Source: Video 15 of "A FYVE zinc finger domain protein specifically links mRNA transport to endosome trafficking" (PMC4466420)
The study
The authors work with the corn smut fungus Ustilago maydis, which grows as long, highly polarised hyphae. They ask how mRNAs and their binding proteins are connected to endosomes, and examine Upa1, a protein with a FYVE zinc finger domain, by deleting its gene or parts of it and filming fluorescently tagged proteins in living hyphae.

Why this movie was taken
It is part of a set comparing tagged proteins in hyphae with and without Upa1. The strain is AB33 (hyphal growth is induced by switching the nitrogen source), expresses Rab5a-Gfp and lacks the upa1 gene (upa1Δ). Rab5a is a small G protein used as a marker of early endosomes. Single panel showing one hypha; fluorescence is displayed inverted, so dark means Gfp signal. 150 frames, 150 ms exposure each; the printed clock is in seconds and runs from 0 to 22.35 s. Scale bar 10 µm. A companion movie shows the same marker in a strain with upa1 intact.

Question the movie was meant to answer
How are Rab5a-Gfp signals distributed in a hypha lacking Upa1, and what, if any, movement do they show over time?

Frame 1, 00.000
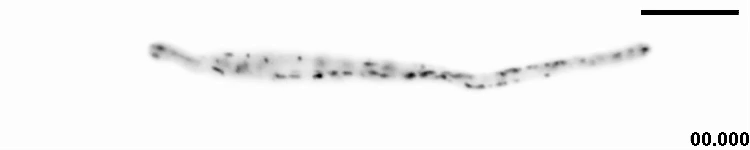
This Ustilago hypha is a long, polarised cell whose early endosomes, marked by Rab5a-Gfp, normally serve as long-distance carriers. From other work, kinesin-3 and dynein shuttle these endosomes in both directions along microtubules, and mRNAs ride on them, bound by the RNA-binding protein Rrm4. Upa1 is a candidate link: FYVE domains typically bind the endosomal lipid PI3P, so Upa1 could hold the mRNA machinery on the membrane. With upa1 deleted, the movie tests whether the endosomes themselves still form, spread and move, or whether Upa1 is needed for that too.

At the start, the endosomal compartment is clearly present. Rab5a still concentrates on many discrete puncta along the roughly 50 µm cell, from the broader part out to both narrow ends, so Upa1 is not required for recruiting it to these structures. Puncta line up in rows, often near the cell edges and in two files at the bend, probably following microtubule tracks, with the paler space between them perhaps occupied by a nucleus or vacuole. The broader part, probably the original cell body, has a narrow extension at each end, which would fit the bipolar growth known from mRNA-transport mutants. Some signals are elongated, from either clustering or movement during the 150 ms exposure; one frame cannot show which, or whether anything is moving.

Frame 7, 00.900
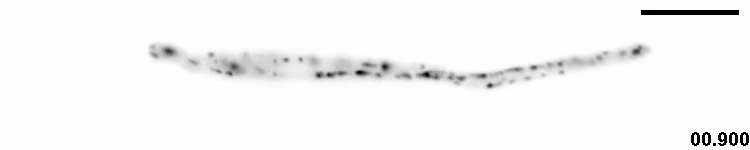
Early endosomes are moving in both directions without Upa1, so the open question of whether anything moves is answered: the transport machinery still engages them. At the bend, one Rab5a punctum runs toward the far narrow end while another comes the opposite way along nearly the same line, each at roughly 2 µm/s. Such steady, directed travel over a micron or more in under a second is too fast for diffusion and fits motors on microtubules, probably kinesin-3 and dynein, though the frames do not show which motor drives which direction.

Below them, a grouped pair pulls apart: a faint punctum heads back toward the broad cell body while the stronger signal creeps the other way. Some elongated signals are therefore clusters of several carriers, or one compartment dividing. Movement is not universal; a small punctum at the cell edge near the bend stays put throughout, perhaps unattached to a motor or paused.

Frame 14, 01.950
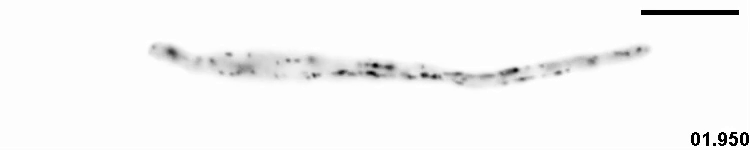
Without Upa1, endosomes still switch between pausing and running, so motors continue to engage them. At the bend, the strong Rab5a signal on the lower edge holds its place for about 0.3 s, then breaks up. Two of its apparent products travel toward the far narrow end in single file, each at roughly 2.4 µm/s. This matched pace suggests a shared track and the same kind of motor, but neither can be identified here.

On the opposite edge, a punctum heads back toward the cell body, slowing from about 2 to 1 µm/s as it closes on other carriers. The signal strengthens as they bunch up, probably from overlap; fusion cannot be distinguished from crowding. Nearer the cell body, another dense cluster forms briefly and then spreads into several puncta. The clusters are therefore short-lived meetings of moving endosomes rather than fixed aggregates, while the small punctum at the cell edge remains still.

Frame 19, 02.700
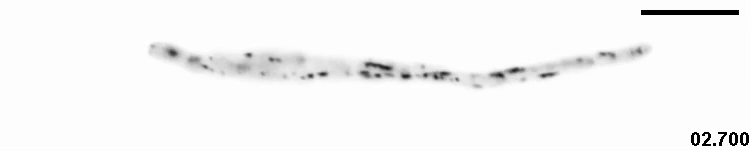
Endosomes without Upa1 keep sustained runs going inside the cell body as well as at the bend, with carriers converging from opposite sides along one cell edge. Two Rab5a puncta travel together toward the near narrow end at roughly 2.3 µm/s, keeping a spacing slightly under 1 µm and closing on a faint, almost still punctum that can no longer be resolved once they arrive. Another punctum on that edge runs toward them at about 2.5 µm/s. Opposed runs along one edge fit different motors using the same or neighbouring microtubules, which cannot be separated here.

On the opposite edge, an elongated signal splits: the stronger part runs back into the cell body at about 2.4 µm/s, while a fainter part leaves toward the bend. It was therefore probably several carriers overlapping, although fission of one endosome remains possible. The running part nears a group that only creeps, perhaps held by balanced motors or a pause. The small punctum near the bend still does not move.

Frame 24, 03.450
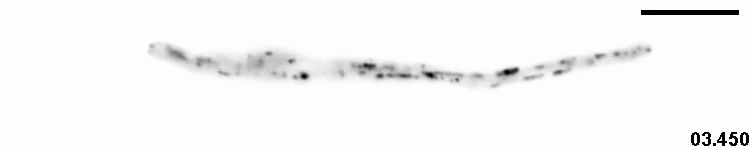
Without Upa1, endosomes on the same stretch of the hypha still run at different speeds, so groups form as fast carriers catch slow ones. On one edge of the cell body, a strong Rab5a punctum runs toward the near narrow end at about 2.5 µm/s and catches another heading the same way at about 1 µm/s, giving one compact, stronger signal. Their unequal pace probably reflects differences in motor engagement or local obstruction; overlap and fusion look alike here.

At the bend, two signals converge into a dense cluster, while on the opposite edge an elongated signal separates into parts heading toward opposite ends. A faint punctum there travels toward the far end at roughly 2.4 µm/s, whereas the small edge punctum on the cell-body side of the bend remains still. In the far narrow end, a row of separate puncta becomes resolved, so endosomes occupy this region close to the tip without Upa1.

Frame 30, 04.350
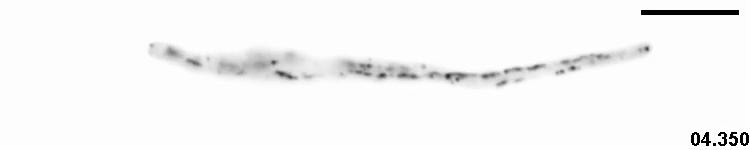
Endosomes without Upa1 can meet head-on and pass without stopping. On one edge of the bend, a faint Rab5a punctum heading toward the far tip at about 2.6 µm/s meets a stronger one running back at roughly 3 µm/s. They overlap for a few tenths of a second, then a strong and a faint signal separate on the expected sides. Because pace and brightness carry through, crossing is more likely than fusion or a rebound, so the pair probably used neighbouring microtubules or different sides of one.

On the opposite edge, the dense cluster draws out into a chain. Its leading part heads toward the far tip at about 2.3 µm/s, while its trailing part speeds up from under 1 to about 2 µm/s toward the cell body. This fits paused carriers being released in opposite directions. In the cell body, the compact signal also lengthens and weakens as it moves toward the near narrow end, favouring overlap over lasting fusion. The small edge punctum stays fixed as others pass, so it is probably unattached or anchored.

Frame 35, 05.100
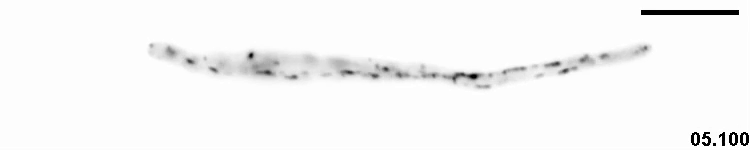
Endosomes without Upa1 can also move across the cell body, not only along it, and pause there. A strong Rab5a punctum appears at one edge within about 0.3 s, then holds still. No approach along that edge is visible; instead a faint smear first extends from the place toward the opposite edge. An existing endosome, or group, therefore probably came across or around the cell and stopped, although rising into focus would look similar.

On the opposite edge, the signal that had lengthened now divides. One part speeds up toward the near narrow end, averaging about 1.8 µm/s, while the other creeps toward the bend at roughly 0.5 µm/s. This further supports overlap over lasting fusion, though one carrier may have reversed. In the near narrow end, another elongated signal draws out and releases a punctum toward the cell body at about 2.5 µm/s.

At the bend, carriers bunch into a denser cluster on one edge; on the other, two separate in opposite directions, each at about 2.5 µm/s. The small edge punctum remains fixed.

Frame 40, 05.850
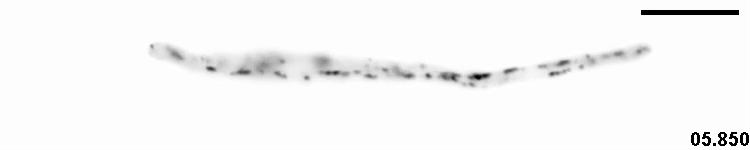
Endosomes without Upa1 also run along tracks above or below the focal plane, so part of the diffuse Rab5a signal in the cell body is probably moving carriers rather than a cytosolic pool. Two blurred patches there approach from opposite directions, one at about 2.5 µm/s, and condense into a single darker patch. Nearby, the strong punctum that had stopped fades within about 0.6 s. As it goes, a faint streak reaches from it toward the opposite edge, so it may have crossed back or left focus; loss of Rab5a from its membrane would have to be very fast.

Below the blurred patches, a dense signal drifts toward the near narrow end and resolves into a row of puncta, again indicating several carriers. Two faint endosomes follow it in tandem at about 3 µm/s, and the leader catches up. From that narrow end, another runs back toward the cell body at a similar speed and joins a nearly stationary punctum.

In the far arm, opposing carriers converge and pause together. The small edge punctum remains fixed.

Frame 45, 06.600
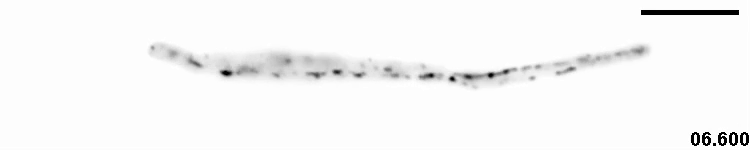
Endosomes without Upa1 repeatedly end their pauses, so meetings in the crowded hypha do not leave carriers trapped. In the far arm, one Rab5a punctum leaves the group that had just converged and runs back toward the bend at about 2.6 µm/s, while the rest stay close together. Release of a single carrier suggests that each endosome's motor activity is controlled individually. On the opposite edge of that arm, grouped signals spread into a file of separate puncta, filling a previously clear stretch.

In the cell body, a dense cluster moves toward the near narrow end at roughly 2 µm/s and meets a punctum running inward at about 3 µm/s. They overlap into one strong signal; fusion cannot be judged yet. The blurred patch formed earlier fades and spreads within 0.75 s, supporting a temporary meeting of carriers out of focus rather than a fixed compartment. The small edge punctum remains still.

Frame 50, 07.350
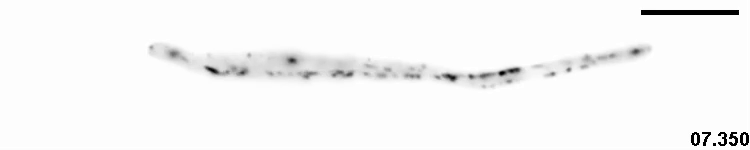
Individual endosomes without Upa1 sustain long runs while neighbouring carriers stall. The Rab5a punctum released in the far arm keeps going into the bend, covering about 2.5 µm at roughly 3 µm/s. Two faint ones approach it along the same edge at about 2.4 µm/s, about 1 µm apart. On the opposite edge, a strong signal heading for the far tip slows from about 2 to under 1 µm/s as carriers ahead bunch up and others arrive from the far side, leaving a cleared stretch beyond. Crowding or opposing motor activity could cause this slowdown.

In the cell body, the strong signal formed by the head-on meeting stretches into a chain, with its leading part moving toward the near narrow end, again favouring overlap over fusion. A second blurred patch darkens there, about 3 µm nearer the narrow end than the one that faded. A carrier creeping toward the bend at under 1 µm/s and fainter signal coming the other way seem to build it. Out-of-focus meetings therefore form at different places, not one fixed site. Signal also concentrates near the far tip, probably as carriers arrive and pause. The small edge punctum stays fixed.

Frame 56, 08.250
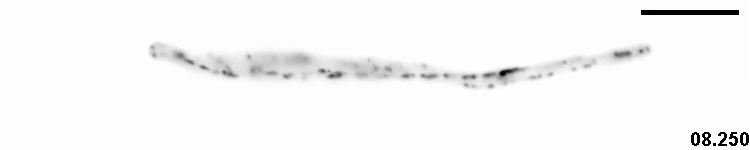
Endosomes without Upa1 leave a crowded cluster one after another, as separately driven carriers rather than as one moving compartment. At the base of the near narrow end, the strong Rab5a signal draws out within about 0.3 s into two puncta. They run into that extension in single file at roughly 2 µm/s, staying about 1.3 µm apart. The constant spacing suggests similar motors on a shared track. A small punctum follows from the cell body at nearly 2 µm/s but stops against a creeping group, so the meeting place refills as others leave. Farther out, one carrier leaves the group in the near narrow end and runs at about 2.5 µm/s to within 1 µm of that tip, where it stops.

At the bend, the strong signal instead compacts and stays put for most of the interval, probably a longer stall, while the cluster on its cell-body side disperses. The blurred patch in the cell body comes apart: its main part moves toward the bend at about 1.5 µm/s and a fainter one the other way, as expected if carriers had only met there. Near the far tip, carriers regroup slightly behind the apex. The small edge punctum remains fixed.

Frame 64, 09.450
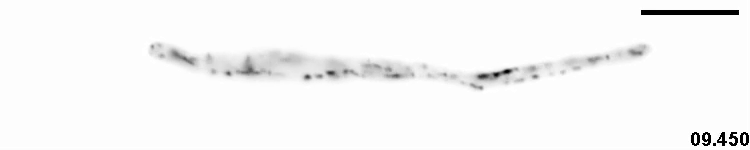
Endosomes without Upa1 gather from both sides at one edge of the cell body, and some of the compartment then spans the width of the cell. Two Rab5a signals run in toward the near narrow end at roughly 2.1 and 2.4 µm/s, while another approaches from that end at about 1.5 µm/s. They join a blurred patch and build a dense cluster, so opposing motor runs again feed one meeting place.

Directly across the cell, a separate small punctum holds still for about 0.75 s, then is no longer resolved. As it goes, a smear rises from the cluster toward its former position and narrows by the end. The punctum may have been pulled across, or carriers may be climbing an oblique microtubule around the cell; the frames cannot separate these.

At the near tip, the carrier that had arrived waits for about a second and begins to move inward only by the end, while a second apical punctum stays beside it. At the bend, the strong group remains stalled and, farther out on the opposite edge, a punctum halts. Near the far tip, the clump loosens into a file reaching back from the apex. The fixed edge punctum near the bend remains.

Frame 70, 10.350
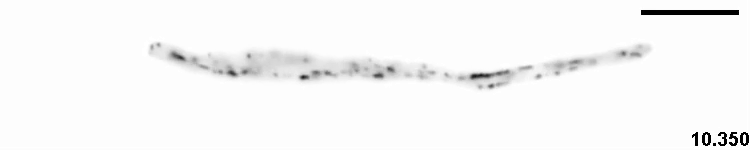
An endosome without Upa1 turns round at a cell end: the carrier that had waited at the near tip runs back about 1 µm and rejoins the group behind it within 0.45 s. In other work, kinesin-3 carries endosomes to microtubule plus ends and dynein takes them back [PMC4148197], which this isolated reversal fits.

On the far arm, endosomes pass one another while others on the same edge stay parked. The halted Rab5a signal there proves to be at least two carriers: one stays, while another runs toward the far tip at about 2 µm/s. It meets an inbound punctum moving at roughly 3 µm/s, and they overlap briefly before signals emerge on both sides. The inbound carrier then reaches the parked one, which strengthens. Crossing again fits better than fusion.

On the opposite edge, the long stall begins to end. A fainter elongated part detaches toward the far tip at about 1.5 µm/s, while the rest spreads slowly toward the cell body, probably as motors regain net force on individual carriers.

In the cell body, the smear condenses into a small punctum on the far side, stops and fades, which favours a carrier climbing across the cell. The fixed edge punctum near the bend stays in place.

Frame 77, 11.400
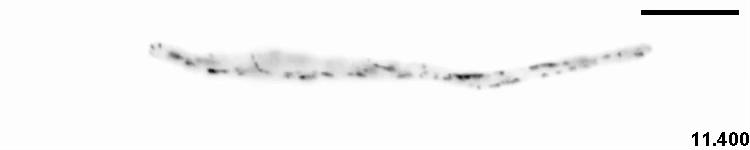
Without Upa1, the long-stalled endosome group at the bend now supplies carriers in both directions. Most of it moves off toward the cell body, its leading edge averaging roughly 1.4 µm/s. The fainter part that had detached keeps going toward the far tip, speeding up to about 2 µm/s, and joins other Rab5a signals there. One punctum from the trailing side of the group is left behind between them and nearly stops. Opposite departures from one stall suggest that net motor force is set on each carrier, probably between kinesin-3 and dynein, although neither is labelled.

On the opposite edge, a strong signal runs toward the far tip at about 2.3 µm/s, with a second carrier following, and then stretches into a chain. The fixed edge punctum is still in place.

In the cell body, an oblique Rab5a thread appears where the carrier had crossed and persists for at least two frames. It may be a file of carriers or a stretched endosome on an oblique microtubule. Nearer the narrow end, carriers gather and stall for about 0.3 s.

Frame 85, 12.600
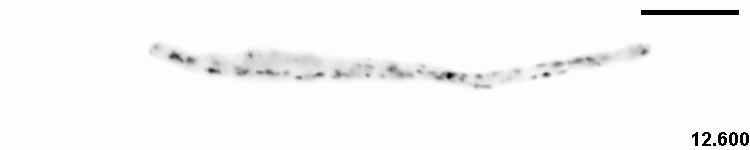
Without Upa1, the endosome group that had left the bend slows and packs together instead of dispersing. The Rab5a signal shortens from about 3 µm to a compact mass of roughly 1 µm, which creeps toward the cell body at roughly 1 µm/s, with fainter carriers shed behind it. Other carriers still lie just ahead, so crowding or opposing motors could be slowing the leaders while followers catch up.

On the same edge, the carrier left behind when the group moved off pauses briefly, then follows at about 2 to 2.5 µm/s. Its stall was therefore reversible, and it shows that motors can run normally behind a slow group.

On the opposite edge, a short file moves toward the cell body and stops beside a carrier already parked at the bend, forming a row that stays nearly put. This may mark a pausing site, though the arrest could be chance. The fixed edge punctum, on the other side of the cell and nearer the cell body, is unaffected.

In the cell body, the oblique thread draws up toward the far edge and fades over about 0.6 s; a punctum then appears at that edge, possibly the same material condensing.

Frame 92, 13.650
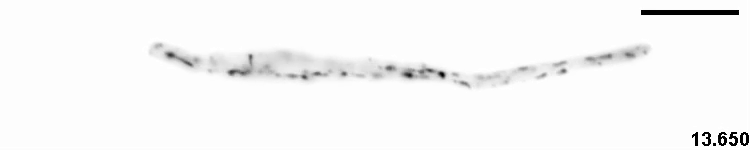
Without Upa1, packed endosomes at the bend come apart again, so the compaction was not lasting fusion. The dense Rab5a mass creeps toward the cell body at about 1 µm/s for 0.3 s, then divides. An elongated part leads at roughly 1.6 µm/s, while a compact part lags and nearly stops by the end. Relief of crowding ahead or stronger motor engagement on the leaders could explain this.

On the opposite edge, the row that had stopped soon moves toward the cell body at roughly 2 µm/s, and the carrier that was parked there earlier leaves too. All were paused rather than anchored, unlike a small edge punctum just ahead, which stays in place.

In the cell body, the punctum left by the oblique thread darkens, then draws out into another thread across the cell by 13.2 s, which remains at the end. This recurrence favours a persistent microtubule track here, though a stretched endosome is possible. Near the far tip, signal thins at the apex, leaving puncta slightly behind it.

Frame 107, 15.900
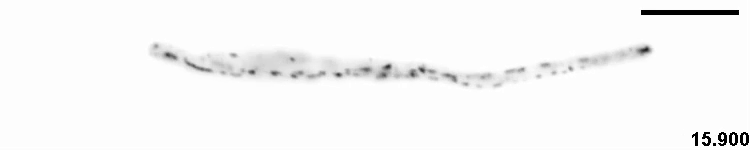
Endosomes without Upa1 now deliver into the far apex and collect there. Rab5a signal first gathers about 3 µm behind the tip, then shifts forward nearly 3 µm over roughly 1.7 s and compacts into one dense apical mass, so arrivals exceed departures for now. In other work, kinesin-3 carries endosomes to microtubule plus ends at the tip, where dynein collects them for return [PMC4148197]. That probably applies here, though no return from this mass is visible yet.

In the cell body, one carrier runs about 6 µm along a single edge toward the near narrow end at nearly 3 µm/s, passing the place where the oblique thread had been; the thread is gone by 14.1 s. In that narrow end, an elongated signal condenses, holds for about 0.3 s and stretches again. A thread then lies along the edge leading into the cell body, probably carriers released from it, although incoming ones could contribute.

Near the bend, two groups on one edge stay almost in place for over 1.5 s while smaller carriers seem to join one and leave it. The dense mass on the opposite edge spreads out within about 0.45 s, yet a compact signal gathers again at the same place and stays, so loss of carriers need not end a stall. The small edge punctum stays fixed.

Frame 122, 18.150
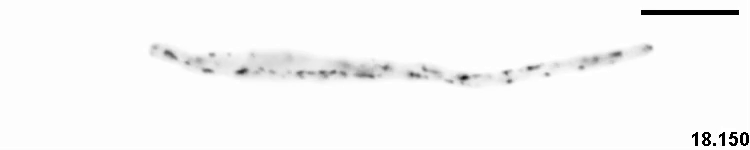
Endosomes without Upa1 now leave the far apex, so the return missing from my last note is visible. The apical Rab5a mass holds until about 16.2 s, then by 16.65 s draws out backward along the arm. It thins to a small remnant, while separate puncta and elongated signals now lie about 3 to 7 µm behind the tip. This fits dynein collecting carriers that kinesin-3 had delivered, although neither motor is seen and forward arrivals continue to be possible.

In the cell body, an elongated file packs into one dense spot within 0.3 s and within the next 0.45 s is replaced by several puncta, again favouring transient overlap over fusion. Nearby, one long-stalled group barely moves for the whole interval and weakens, probably shedding carriers, while its neighbour across the cell disperses by 16.65 s.

At the near narrow end, the edge thread condenses at its cell-body end and then reappears, suggesting repeated traffic along a persistent track.

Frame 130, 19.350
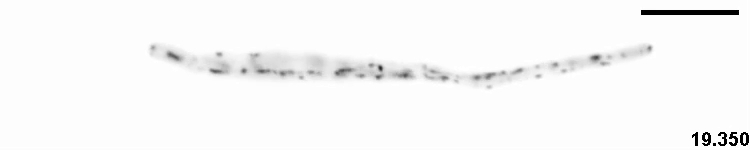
Endosomes without Upa1 break up another dense meeting at the bend by leaving in opposite directions. The Rab5a mass holds until 18.3 s, then weakens and stretches as most of it moves toward the far tip at roughly 1 µm/s. A fainter part splits off toward the cell body at 2 to 3 µm/s and bunches with carriers arriving from that side. A small punctum left between them hardly moves at first. The unequal departures again suggest separately driven carriers, although fission is possible.

In the cell body, a packed spot gives way to several puncta within 0.3 s, while farther toward the bend a close pair stays put from 18.6 s as signals beside it rearrange. Arrest is therefore local, perhaps from lost motor engagement or balanced motors.

In the far arm, a grouped signal creeps backward at about 1.5 µm/s, continuing the retreat from the apex, where a small remnant persists. The fixed edge punctum stays in place but looks fainter, probably partly because a neighbour no longer overlaps it.

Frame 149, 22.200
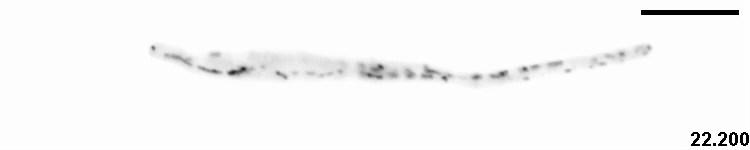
Endosomes without Upa1 still gather, pause and redisperse as the recording closes. In the cell body toward the near narrow end, one Rab5a punctum stays put from 19.35 to about 20.7 s, then an elongated group beside it shifts over at nearly 2 µm/s. They pack into a very dense mass that draws out toward the narrow end by 22.2 s, so a parked carrier can seed a transient cluster. Whether it blocks the track or simply shares a pausing site is unclear. On the opposite edge, another carrier runs the same way at roughly 2 µm/s, slows, and reaches a parked punctum, which darkens and later smears.

A second cluster, nearer the bend, also builds and then spreads into rows. In the far arm, the retreating group loosens into separate carriers.

Upa1 is therefore dispensable for endosome formation and bidirectional motility here. Any subtler defect needs the companion movie, and mRNA attachment cannot be judged from Rab5a alone.

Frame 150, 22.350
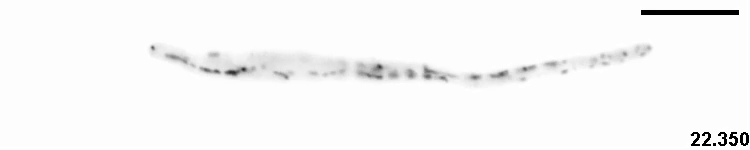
Endosomes without Upa1 are still regrouping in the final 0.15 s, although one frame step is too short to establish sustained runs. Near the base of the near narrow end, the dense Rab5a mass in the cell body reaches slightly farther toward that end, while the compact punctum at its cell-body side stays in place. This fits some carriers leaving while another remains parked, so the mass is probably still several endosomes with separately controlled motors.

Just ahead, an elongated signal resolves into two lumps, and a faint piece appears in the gap leading into the narrow extension. It could have come from either neighbouring group, so its direction is uncertain. The blurred signal on the opposite edge barely changes, and no clear large-scale redistribution occurs elsewhere. The recording therefore ends with Rab5a-marked endosomes still spread to both ends and no sign of the system settling into a fixed arrangement.

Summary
Early endosomes in this hypha act as long-distance carriers. From other work, kinesin-3 and dynein move them along microtubules [PMC4148197]; neither motor nor track is labelled here. Without Upa1, Rab5a still marks discrete puncta from end to end (00.000). Carriers run both ways by 00.900, mostly at 2–3 µm/s, too fast and directed for diffusion, and several traces continue for about 8–13 µm, allowing for merging. Opposing carriers appear to pass one another near 04.350. Others bunch, stall and redisperse: the dense group at the bend at 08.250 holds for about 2 s, then by 11.400 sends most carriers toward the cell body and a fainter part toward the far tip. Chains emerging from such groups make temporary overlap likelier than lasting fusion. At the near tip one carrier arrives by 08.250, waits about a second and runs back by 10.350. Carriers collect at the far apex by 15.900 and draw back by 16.65 s, fitting delivery followed by return. Thread-like signals cross the cell body between about 9.5 and 14 s. At 22.350 endosomes still occupy the whole cell. Grouping changes continually, while overall distribution stays broadly similar.

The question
The movie answers the stated question clearly for this hypha. Rab5a-Gfp lies on many puncta and short-lived clusters throughout the cell, including both narrow ends (00.000, 22.350). Many signals move in both directions, with pauses and a clear turnaround at the near tip (08.250 to 10.350). Opposed runs by 00.900, the apparent crossing near 04.350 and apical filling and emptying from 15.900 to 18.150 show this best. Upa1 is therefore not essential for forming Rab5a-positive endosomes or moving them. The companion hypha with upa1 intact shows a similar mixture of runs in both directions, stalls and parked signals, with no obvious difference in speed. One cell per strain cannot exclude subtle effects on speed, run length or carrier number. Attachment of mRNA or Rrm4 is not tested; other work describes the effect of Upa1 loss as specific to Rrm4 transport [PMC5415202].

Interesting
1. A smear or thread of Rab5a signal spans the cell body at the same place at 09.450, 11.400 and 13.650, often with a punctum at its far end. It could be carriers filing along an oblique microtubule, or a stretched endosome. Recurrence is clear; the cause is uncertain. Image tubulin with Rab5a in fast 3D, then depolymerise microtubules.

2. A small edge punctum on the cell-body side of the bend keeps its position and strength through the whole movie while others pass. It might be an anchored or motor-free endosome. Its immobility is well supported; its nature is a guess. Other parked carriers, such as the one a file joins at 12.600, leave within seconds. Co-image motors and a late-endosome marker, and photobleach it to test exchange.

3. The cell narrows at both ends, and carriers reach each. This could reflect bipolar growth, known for upa1Δ hyphae [PMC9249222], but one cell without a growth record makes this tentative. Compare shapes across many upa1Δ and upa1-intact hyphae, with time-lapse of growth and re-expression of Upa1.

